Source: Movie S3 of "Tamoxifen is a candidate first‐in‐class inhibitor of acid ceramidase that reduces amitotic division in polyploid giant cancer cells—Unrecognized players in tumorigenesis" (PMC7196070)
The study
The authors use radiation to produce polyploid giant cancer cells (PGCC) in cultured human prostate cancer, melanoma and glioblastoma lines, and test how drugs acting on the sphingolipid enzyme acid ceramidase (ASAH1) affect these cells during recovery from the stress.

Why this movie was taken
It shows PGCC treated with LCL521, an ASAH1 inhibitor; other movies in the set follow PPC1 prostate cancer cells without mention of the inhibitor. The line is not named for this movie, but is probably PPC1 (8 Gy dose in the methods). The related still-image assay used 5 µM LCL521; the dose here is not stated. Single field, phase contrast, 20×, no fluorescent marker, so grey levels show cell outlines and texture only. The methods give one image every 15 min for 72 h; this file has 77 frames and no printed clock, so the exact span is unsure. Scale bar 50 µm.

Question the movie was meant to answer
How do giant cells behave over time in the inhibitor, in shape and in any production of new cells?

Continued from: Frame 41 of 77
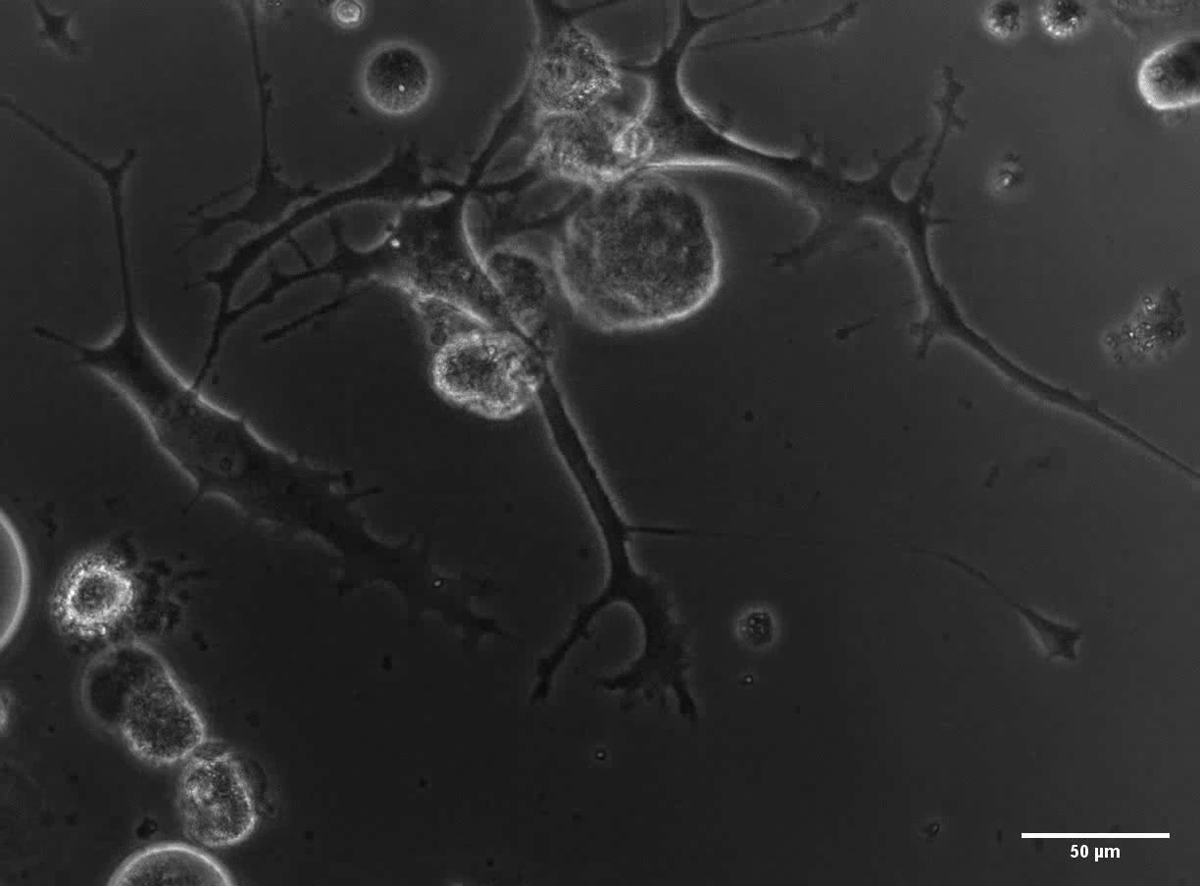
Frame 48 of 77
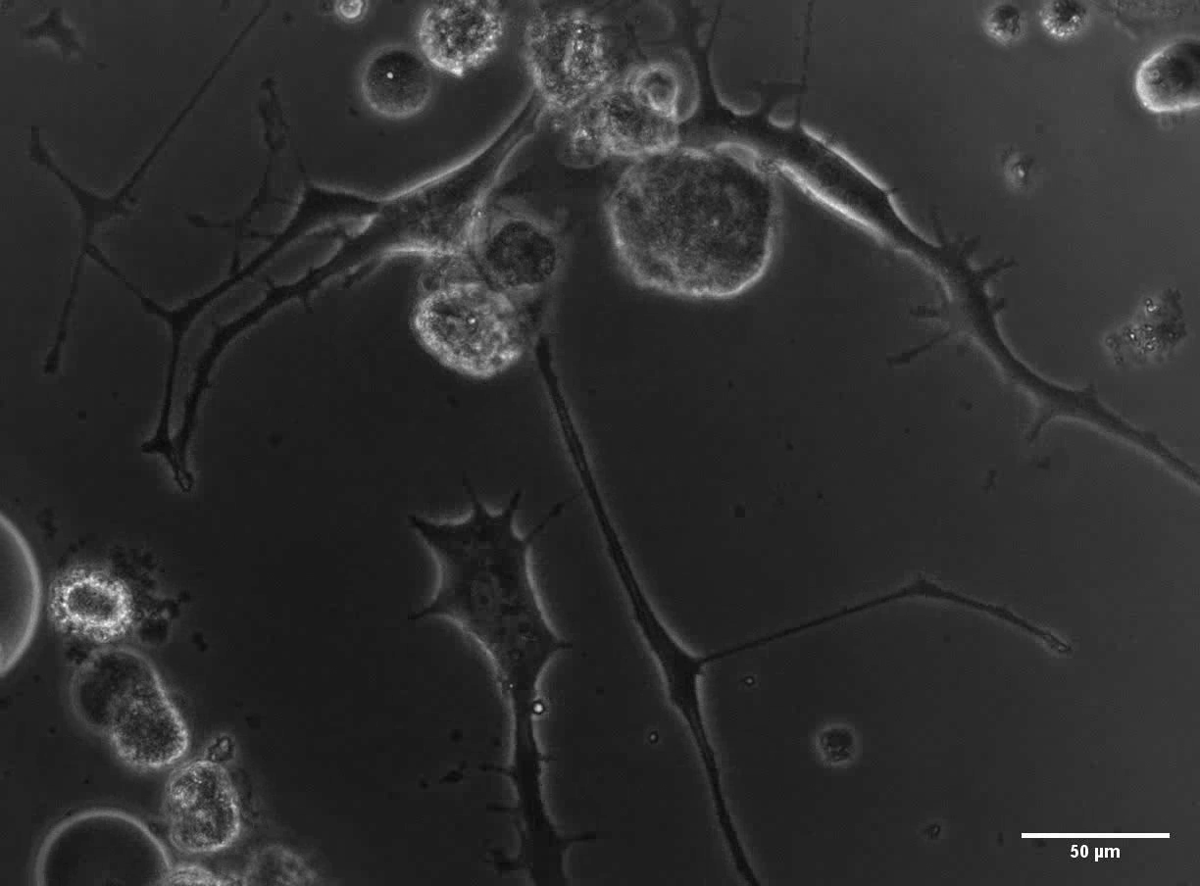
The upper-left giant completes its run, then reverses within about two frames. By frame 45 its body lies roughly 130 µm from its frame 41 position, trailing a thin tail that still reaches a cluster arm. Cytoplasm refills that tail at frame 46. By frame 47 the tail has left the arm and the body follows back along it; by frame 48 the old rear is broad and spiky, with dense bodies still visible. Front and rear therefore remain interchangeable.

The lower process refills its long side thread and keeps the anchored tip, so my expected breakage was wrong. Its upper end tapers beneath the blebbed sphere, leaving at most a faint link to the cluster. My "arm" reading is therefore doubtful: it is either a separate cell or a severing extension. With no nucleus visible, it cannot count as progeny.

The giant beside the large rounded body gathers into a thicker spindle. The large body shifts about 20 µm, whole, and another granular sphere enters from outside. No division is visible.

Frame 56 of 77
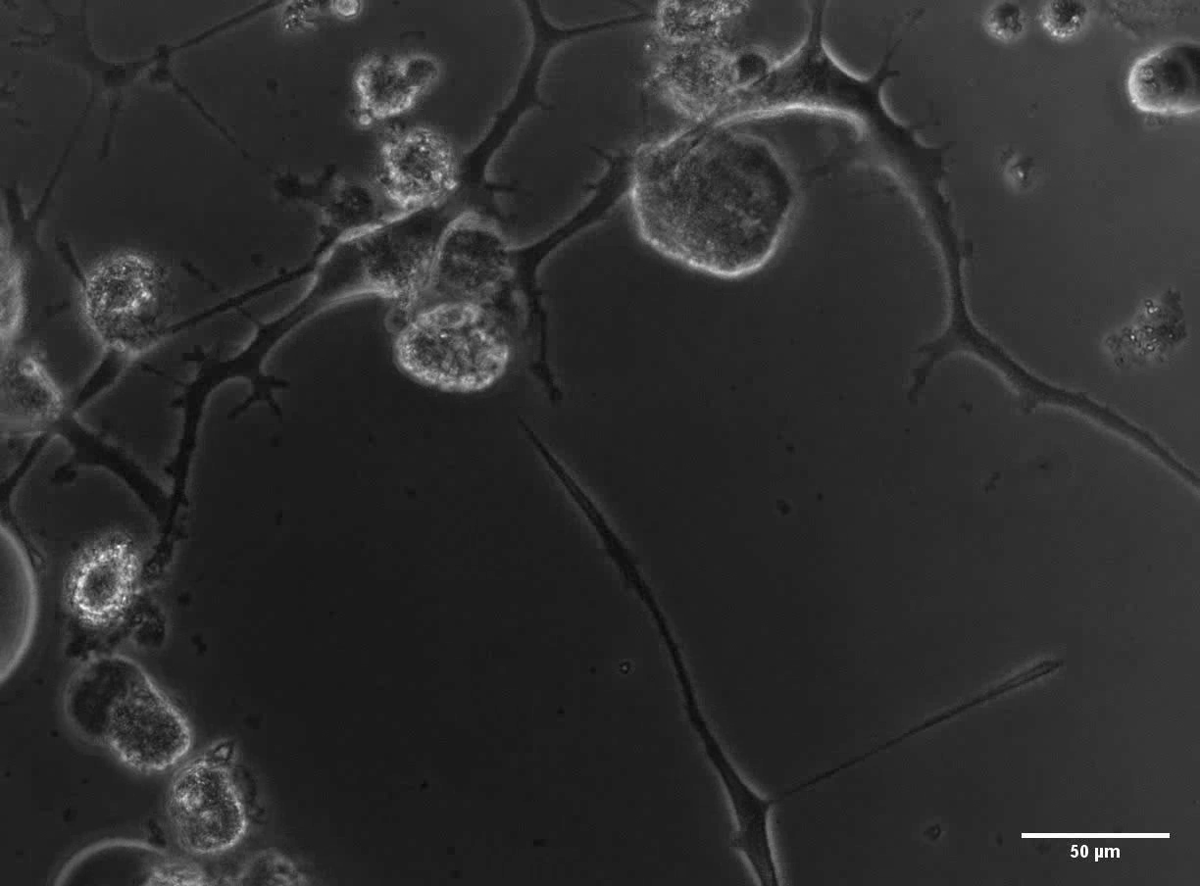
The lower process detaches from the cluster and moves away, so it is better explained as part of a separate cell than as a cluster arm. Its upper tip stays against the blebbed sphere until about frame 53, then pulls clear. Its junction slides about 50 µm outward while the side thread's far tip stays nearly fixed and the bent thread straightens, as expected under tension. It continues out of view, where its nucleus may lie; birth of a new cell is not shown.

A cluster giant also captures a bystander. A smooth round body about 20 µm across had kept almost the same place since the start. At frames 50 and 51 the giant pushes a short spike toward it, and by frame 52 the body sits on the giant's flank, about 35 µm away. The spike probably stuck and shortened; engulfment is not shown.

The giant at the large rounded body spreads a thin lamella toward the blebbed sphere, then concentrates it by frame 55 into a branched arm.

The upper-left giant briefly advances, flattens around its dense-bodied nucleus at frame 51, then leaves by frame 56. Granular spheres enter from outside, one shifting about 50 µm onto a cluster arm. No division is visible.

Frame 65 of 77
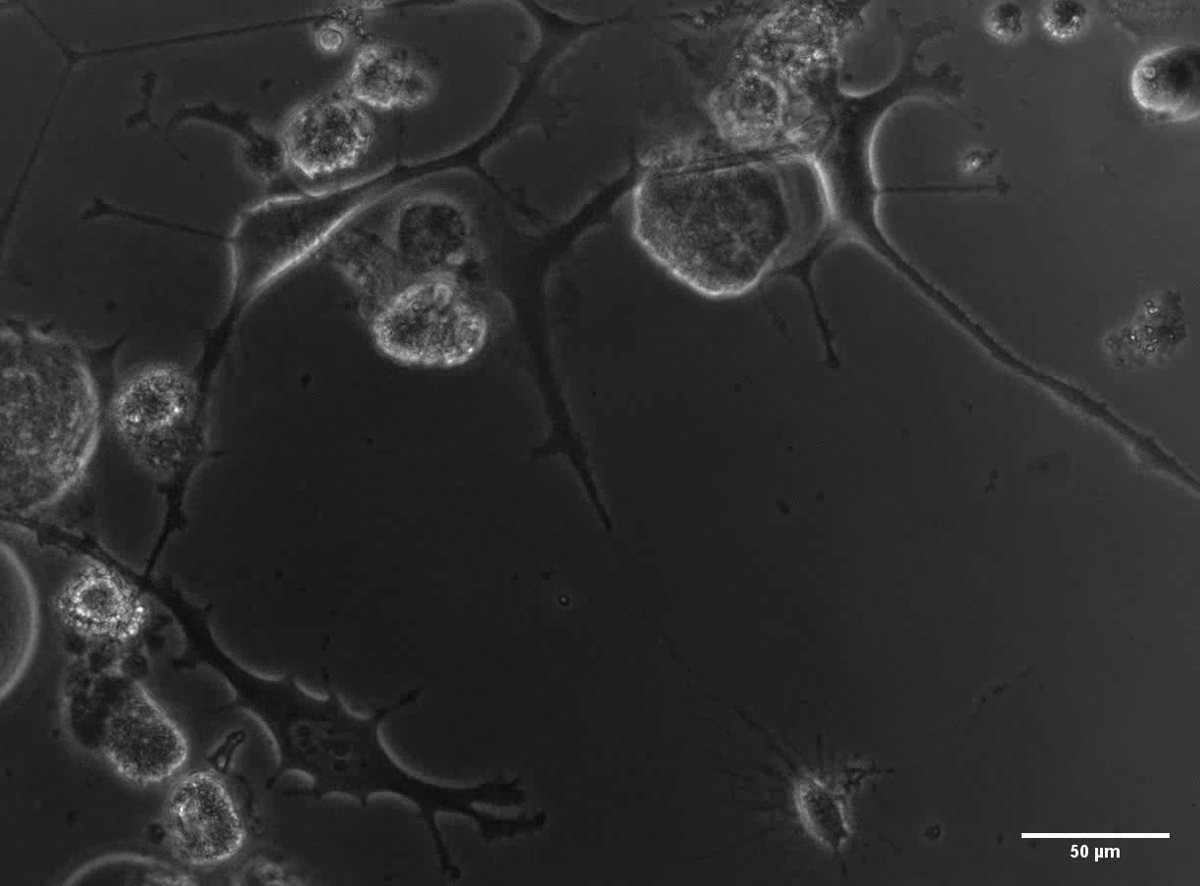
The stretched lower process collapses in a single step, leaving a compact cell or fragment. It slides and thins through frame 59. At frame 60 the long strand is gone and a bright body about 15 by 25 µm sits near its former junction, still holding the side thread and one fine fibre that runs out of view; by frame 61 both are lost, and a small knob, probably the recoiled side thread, sticks to its flank. Sudden loss of adhesion and elastic recoil would explain this.

Fine fibres become visible from frame 62. Some radiate from the body as it slides; others lie along the abandoned tracks of the strand and side thread, away from any cell. Most are therefore probably retraction fibres or adhesive remnants, though some new protrusion is possible. The body could be the whole small cell or a severed piece of a larger one, so my idea that a nucleus lay outside the field is unsettled. It resembles progeny, but no division produced it.

A cluster arm extends about 45 µm along the vacated route by frame 59, then holds. Another arm touches a granular sphere at frame 61, and the sphere moves about 45 µm onto and down it, probably hauled by contraction. A flat giant with intact dense nuclear bodies crawls in past the rounded cells.

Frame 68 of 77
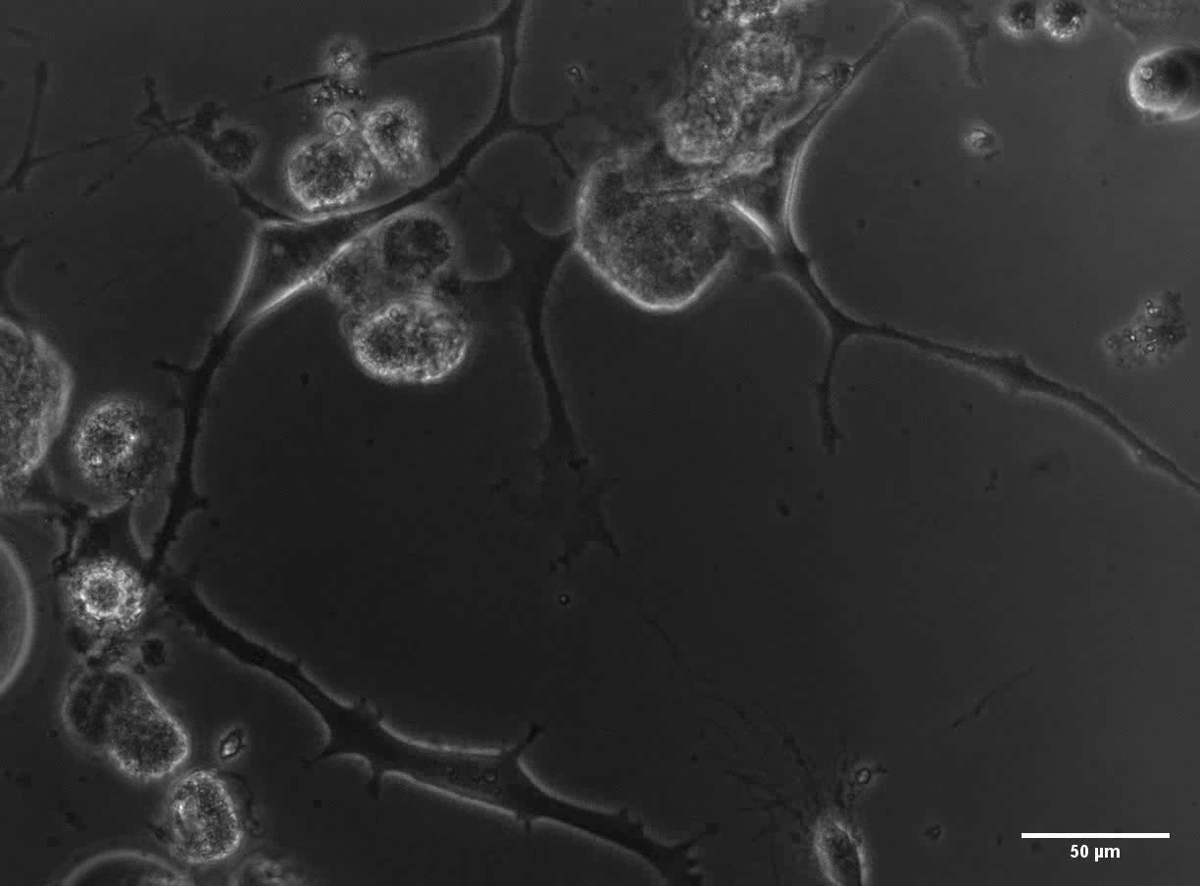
The flat giant resumes a polarised run, carrying its nucleus and front about 55 µm along the substrate. Its broad, many-pointed body is drawn into a spindle, while the rear arm keeps its overlap with the branched cell. The nucleus becomes harder to see as the body narrows, but no division is visible.

The cluster arm first pulls its tip back about 15 µm at frame 66, then re-extends and spreads it into a thin, ragged sheet by frame 68, probably through renewed actin protrusion. It loses its link to the branched cell, which then extends a branch toward the large rounded body. The giant on that body's other side thins as its branch point slides about 35 µm outward. The large body shifts about 20 µm, whole, probably pulled by its neighbours.

The compact body left by the collapsed process slides about 15 µm away from its fibres, which stay behind on the substrate with a small fragment. This strengthens the reading of most of them as retraction fibres rather than new protrusions.

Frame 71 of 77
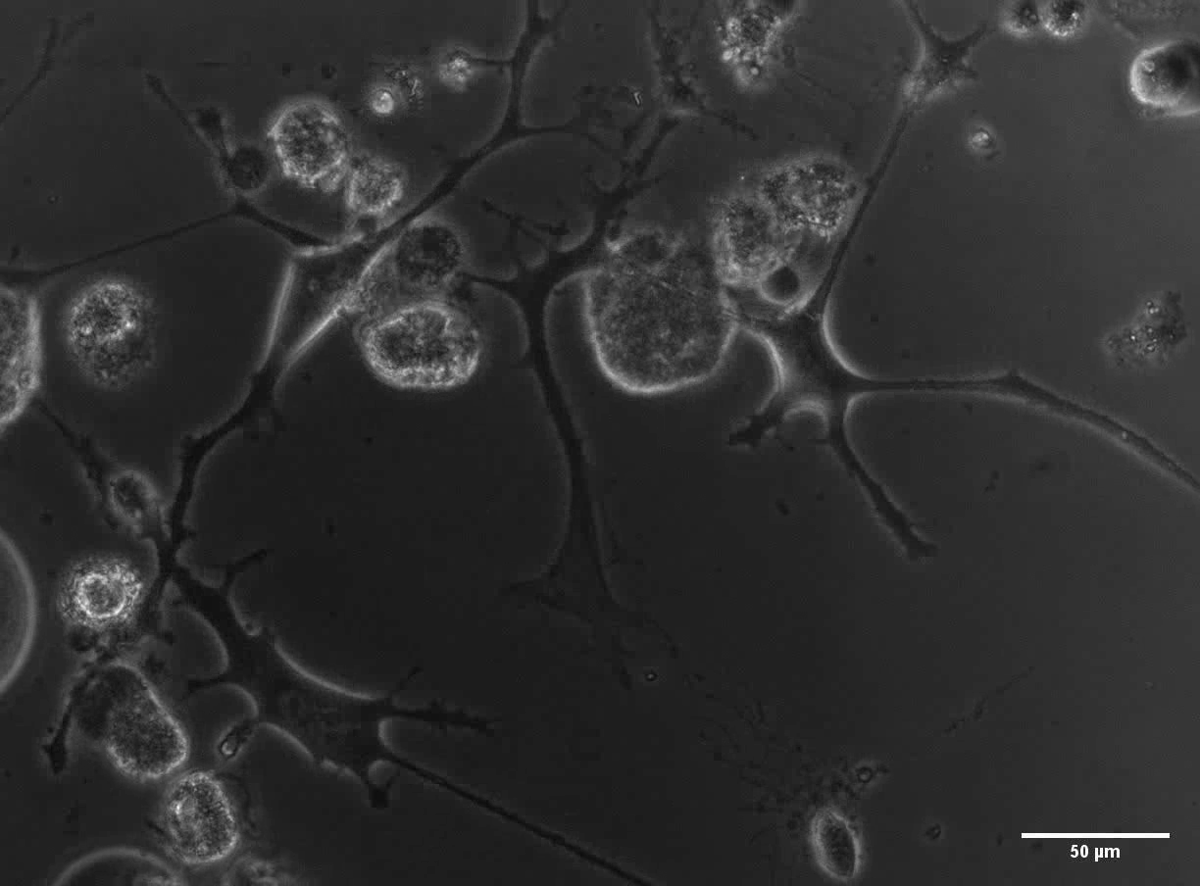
The giants remain contractile and exploratory, reversing direction within a few frames. The flat giant's run toward the field edge ends: from frame 69 its rear arm thickens and its body draws back, reaching about 65 µm by frame 71 and broadening around dense nuclear bodies, while the former front stays held as a long thread and a new arm grows sideways. My "polarised run" was therefore brief, not a lasting commitment.

Behind it, another cell throws up an arm whose tip advances about 40 µm between frames 69 and 70, then collapses by frame 71. A granular sphere rises with the tip and drops back about 40 µm after the collapse, strong evidence that it is cargo.

The giant right of the large rounded body spreads a thin lamella at frame 69, then concentrates it into a new branch, while its lower arm lengthens about 45 µm. Above, the granular mass parts into already distinct spheres, uncovering a branched process; this is separation, not birth. The large body shifts about 25 µm, whole, and the compact body barely moves.

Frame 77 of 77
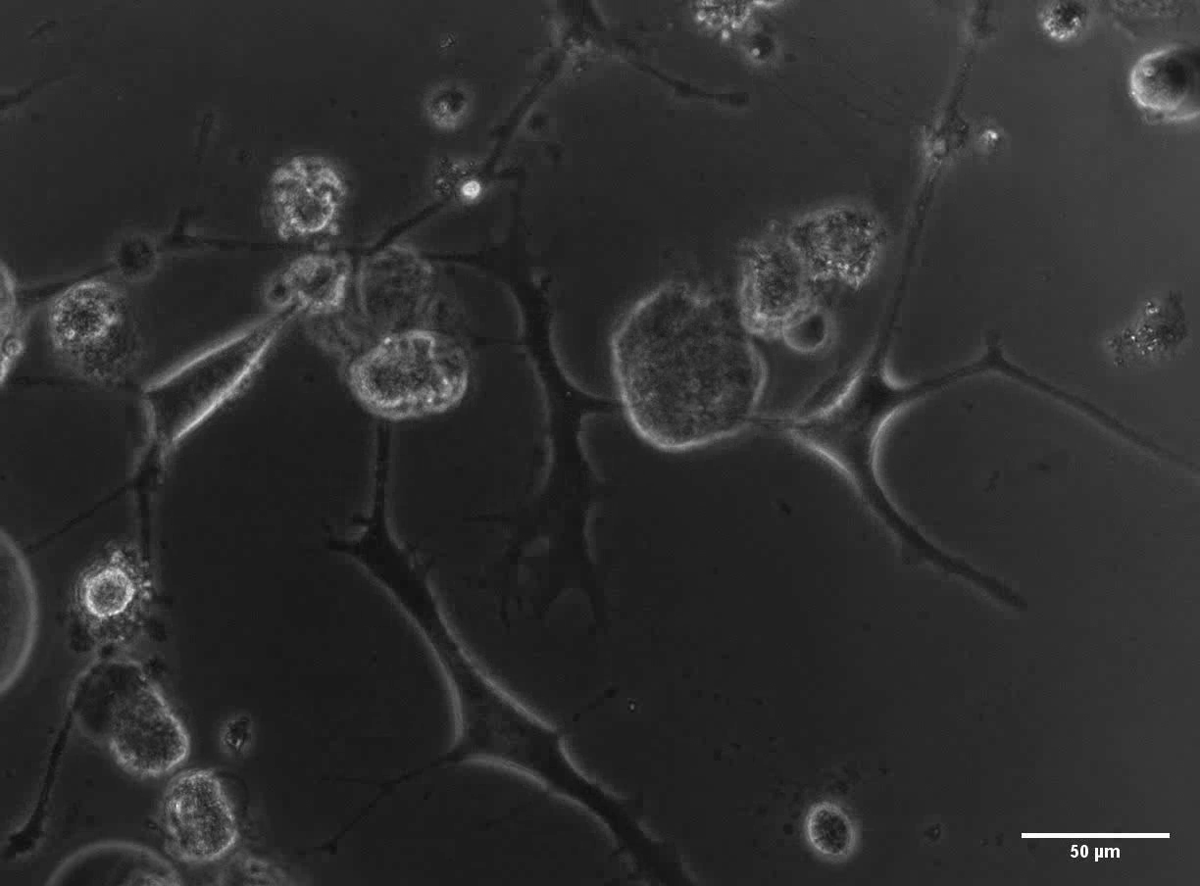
The flat giant swaps its grip on the branched cell for a new foothold, still able to remodel actin and adhesions late in the movie. It fans out pointed arms from frame 72. By frame 75 one reaches the blebbed sphere and the old link is lost; by frame 77 the cell body lies about 70 µm from its frame 71 position, with the arm held taut behind it.

The upper-left cell thickens into a bright-edged spindle and slides about 45 µm off a crossing process, so what looked like one branched cell was at least partly overlap. A granular sphere follows its tip, probably as cargo. Another becomes coarser and lobed, which favours degeneration. The compact body rounds up, and its fibres break into beads and fade from frame 73, as expected for abandoned remnants; a neighbouring lamella reaching their outer ends may have helped clear them.

The large rounded body shifts about 20 µm, whole. No division or budding of progeny is visible in this interval. Giants in this field therefore stay motile without visibly producing offspring, but without a matched untreated field this cannot be credited to ASAH1 inhibition.

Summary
Radiation-induced giants are cancer cells that keep enlarging without completing division. ASAH1 inhibition should raise their ceramide, which would favour arrest or death, but this movie shows only behaviour. The adherent giants crawled throughout by coupling protrusion, adhesion and contraction. Thin lamellae spread, gathered into branched arms, and bodies moved along anchored processes while large, dense-bodied nuclei stayed whole where visible. Direction was easily reversed: the upper-left giant refilled a rear process by frame 9, recoiled its released rear at frame 33, reused it as a front by frame 38, and reversed again at frames 46-48. One tethered cell rounded up by frame 15 and stayed rough-surfaced and rounded to frame 77, probably degenerating. A stretched process collapsed into a compact body between frames 59 and 60. Granular spheres mostly moved with neighbouring cells. At 15 min per frame the movie would span about 19 h. Runs of 17-36 µm per frame would then mean about 70-145 µm/h, which seems fast for such spread cells, so frames may have been dropped and the true span may be longer; frame numbers are safer.

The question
The movie answers partly. Under the inhibitor, giants continually changed shape, between flat, branched and spindle forms, and stayed motile to the end (frames 5, 27, 48, 77). I saw no division, budding or release of a proven new cell. The best progeny-like candidates have other explanations: a probable tail remnant (frame 8), a body uncovered by retreating cytoplasm (frame 38) and a collapsed process (frame 60). This fits other work in which LCL521 raised ceramide at the surface of PPC1 giants, gave a "barren branching" form and prevented progeny (PMC9142539). Cells leaving the field, overlap and an uncertain span mean that rare or late progeny could be missed. The companion movies without mention of the inhibitor show different fields: one has broader, flatter giants; in the other the end of a giant's arm breaks free and stays spread and motile for some 30 frames. They are not matched controls, so neither the absence of progeny nor the shapes can be attributed to ASAH1 inhibition from this movie alone.

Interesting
1. Giants turned rear processes into fronts (frames 9, 33-38, 46-48). Anchored processes may preserve return routes, or polarity may be unstable. In other work, cisplatin-induced PC3 giants moved more directly than their parents (PMC10338627), so frequent reversal may be particular to these cells or this treatment. I am confident of the reversals, not the mechanism. Image labelled actin and paxillin, perturb Rac or ROCK, and compare with untreated giants and diploid parents.

2. Stretched processes may leave cell fragments (frame 8, less certainly frame 60). Both pieces rounded up here, whereas the freed arm end in the companion movie stayed spread and changed shape. If such pieces lack nuclei, they could inflate progeny counts in phase contrast; if they carry one, severing may be how progeny form, and the inhibitor might act on survival of the piece. Confidence is moderate for frame 8 and low for frame 60. Label nuclei with H2B and membranes, then follow each fragment for DNA and division.

3. Giants appear to capture and haul rounded bodies: one that had barely moved for 49 frames was reached by a short spike and drawn about 35 µm onto a giant (frames 50-52), another moved along an arm (frames 61-65), and a third rose and fell with an arm tip (frames 69-71). They could be clearing dying neighbours or merely sticking to them; no engulfment was seen. I am fairly sure of the transport, unsure of its function. Test with annexin V, a viability dye, a pH-sensitive engulfment reporter and myosin inhibition.

